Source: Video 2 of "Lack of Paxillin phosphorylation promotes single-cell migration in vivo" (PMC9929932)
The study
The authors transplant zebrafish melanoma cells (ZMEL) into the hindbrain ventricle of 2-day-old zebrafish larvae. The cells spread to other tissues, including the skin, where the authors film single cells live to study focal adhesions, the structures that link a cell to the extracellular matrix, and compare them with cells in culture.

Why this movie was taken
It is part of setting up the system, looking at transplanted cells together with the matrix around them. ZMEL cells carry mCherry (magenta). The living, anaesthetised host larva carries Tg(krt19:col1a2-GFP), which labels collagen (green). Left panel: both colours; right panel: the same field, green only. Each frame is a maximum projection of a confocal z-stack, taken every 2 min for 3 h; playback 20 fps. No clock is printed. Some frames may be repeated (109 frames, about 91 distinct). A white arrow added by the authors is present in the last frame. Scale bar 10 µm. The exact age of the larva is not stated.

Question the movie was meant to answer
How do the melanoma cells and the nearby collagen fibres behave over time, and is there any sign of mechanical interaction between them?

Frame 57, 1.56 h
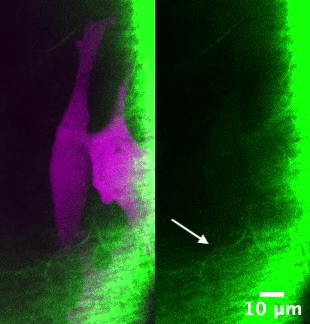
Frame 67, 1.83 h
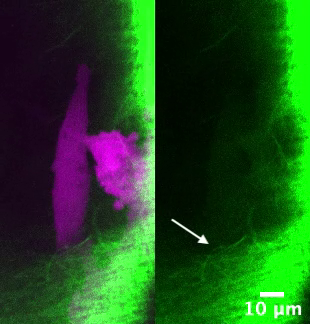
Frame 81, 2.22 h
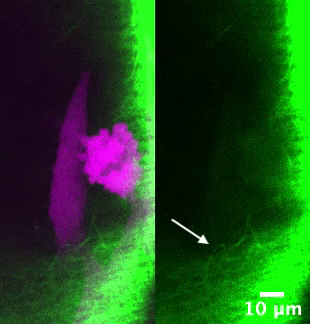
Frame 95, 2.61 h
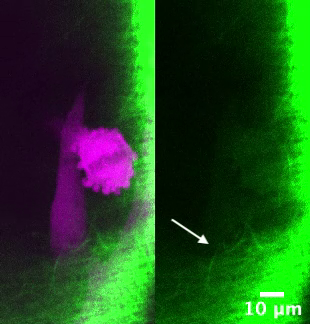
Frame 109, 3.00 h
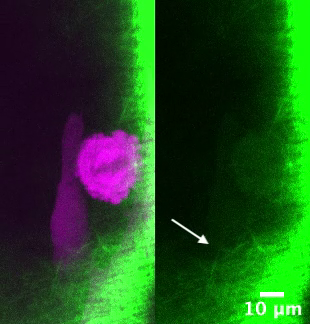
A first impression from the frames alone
A fine fibre straightens and swings sideways beneath the broadening foot while the dense collagen barely moves sideways. Frames: after about 2.1 h the fibre descending from the foot clears, straightens and shifts a few micrometres sideways as the foot broadens; the dense collagen shifts less than 1 µm sideways. Uniform drift cannot give this difference. Inference: the foot pulls or pushes the fibre locally. Focus clearly changes over the same period, and a different portion of a slanted fibre entering the projection could mimic a swing. This is the movie's most direct candidate for cell-matrix mechanics.

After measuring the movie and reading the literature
Thin collagen fibre slides beside a melanoma cell
Beside the advancing foot of one melanoma cell in living fish skin, one thin collagen fibre slides about 2.5 micrometres sideways and loses its bow while the dense collagen next to it hardly moves sideways; this continues a fibre-bending event the authors already published, and which cell moves the fibre is not settled.

An elongated melanoma cell rests its lower end, the foot, near a few thin collagen fibres in fish skin. The first reader saw one fibre straighten and move sideways after about 2.1 h. In this one fibre the observation holds. With the collagen's own drift removed it slides 2.5 µm rightwards by 2.97 h, in 13 of 13 rows and more near the foot. Synthetic movies with no fibre motion gave at most 0.37 µm. Neighbouring patches move up to 0.35 µm sideways, though 1.1-1.7 µm downward, and 8 of 8 single ridges move less than the fibre. Its departure from a line falls from about 0.39 to 0.12 µm. It mostly slides; the angle shows no lasting swing.

Three results count against a simple reading that the broadening foot drives it. The fibre starts at 1.80 h, before the foot advances at 2.10 h. Their rates correlate at 0.34, which a quarter of arbitrary time shifts match. And the start coincides with the bright neighbour rounding up for division, when it shortens by 13 µm; a dim process on the fibre's right also withdraws to the right. In favour of the foot: the fibre's upper end lies at the foot's corner in projection, motion fades quickly with distance, and it continues for an hour after most of the neighbour's shortening, as the foot descends about 6.5 µm. I put the elongated cell at about 0.5 and the neighbour at 0.25. Cause, contact in depth, and pull versus push are untested.

Focus is a weaker rival. A fixed fibre in a projection should lengthen or fade rather than glide, and the track is unbroken. Visibility does improve, which explains part of 'clears'. Tilt that differs with depth cannot be excluded without the stacks.

The source paper already uses this fibre. Its text says a fibre bends toward the migrating cell and that cells pull on collagen; Fig. 1H traces it from 1:20 to 2:20. The last 40 minutes and any displacement value were not found in what I read, but they continue the same event. Cancer cells moving fibres by micrometres is known in gels (PMC9098560). The one other movie opened has no collagen and none is described with it, so repetition is not testable. What remains is a drift-controlled number for a published claim, and a caution that a dividing neighbour shares the timing.

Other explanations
1. The neighbouring cell, about 0.25. FOR: its height falls from 103 to 72 px (13 µm) between 1.8 and 2.0 h, within error of the fibre's break; a dim process to the fibre's right withdraws rightwards, 79 to 91 px, 5 µm over 3 h, the direction the fibre moves. AGAINST: the fibre keeps moving for an hour after most of that shortening; the process edge has no defined break (0.9-2.7 h); most collagen between moves little sideways, though one ridge moved +1.09 µm.
2. Focus change showing another part of a slanted fibre, about 0.1. A fixed fibre in a maximum projection can lengthen or fade but should not glide, and the kymograph is smooth (geometric inference). But focus or contrast does change: prominence rises 13.8 to 24.1 grey levels, so part of 'clears', and perhaps part of 'straightens', is visibility.
3. Tissue drift, growth or roll alone, about 0.1. Drift alone gives at most 0.37 µm in the corrected tracker. Depth-dependent roll is not excluded without stacks.
4. An unlabelled host cell, about 0.05; untestable.

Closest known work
PMC9929932 (opened): same fibre, same movie, same inference of cell force; differs in stopping at 2:20, calling it buckling, and giving no displacement or drift control. What is left as new: a drift-controlled displacement and the last 40 minutes, in 1 fibre.
PMC9098560 (opened): bladder cancer cells in 3D collagen gels push and pull fibres by a few µm, up to 7.1 µm, including at the sides; same kind and scale, but in gels.
PMC6080847 (opened): made the krt19:col1a2-GFP line; wounded collagen wrinkles as if released from tension; no single cell moving a fibre in passages read.
PMC12557527 (not opened, listing): forces at single-fibre scale on artificial fibres.
PMC6581915 (not opened, listing): immune cells breach the zebrafish basement-membrane zone.

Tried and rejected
Grid displacements in dark and saturated regions were unreliable. The distant upper-left fibre was tried as a no-cell control, but its contrast fell to noise by about 2 h, so only nearby fibres serve. A particle left of the foot could not be followed; the maximum found after frame 48 is fixed beside the arrow graphic. The first tracker switched between ridges before about 1.5 h and failed its synthetic check; the drift-corrected one passed. Rate correlation of fibre and foot is not significant. The process-edge break was uninformative.

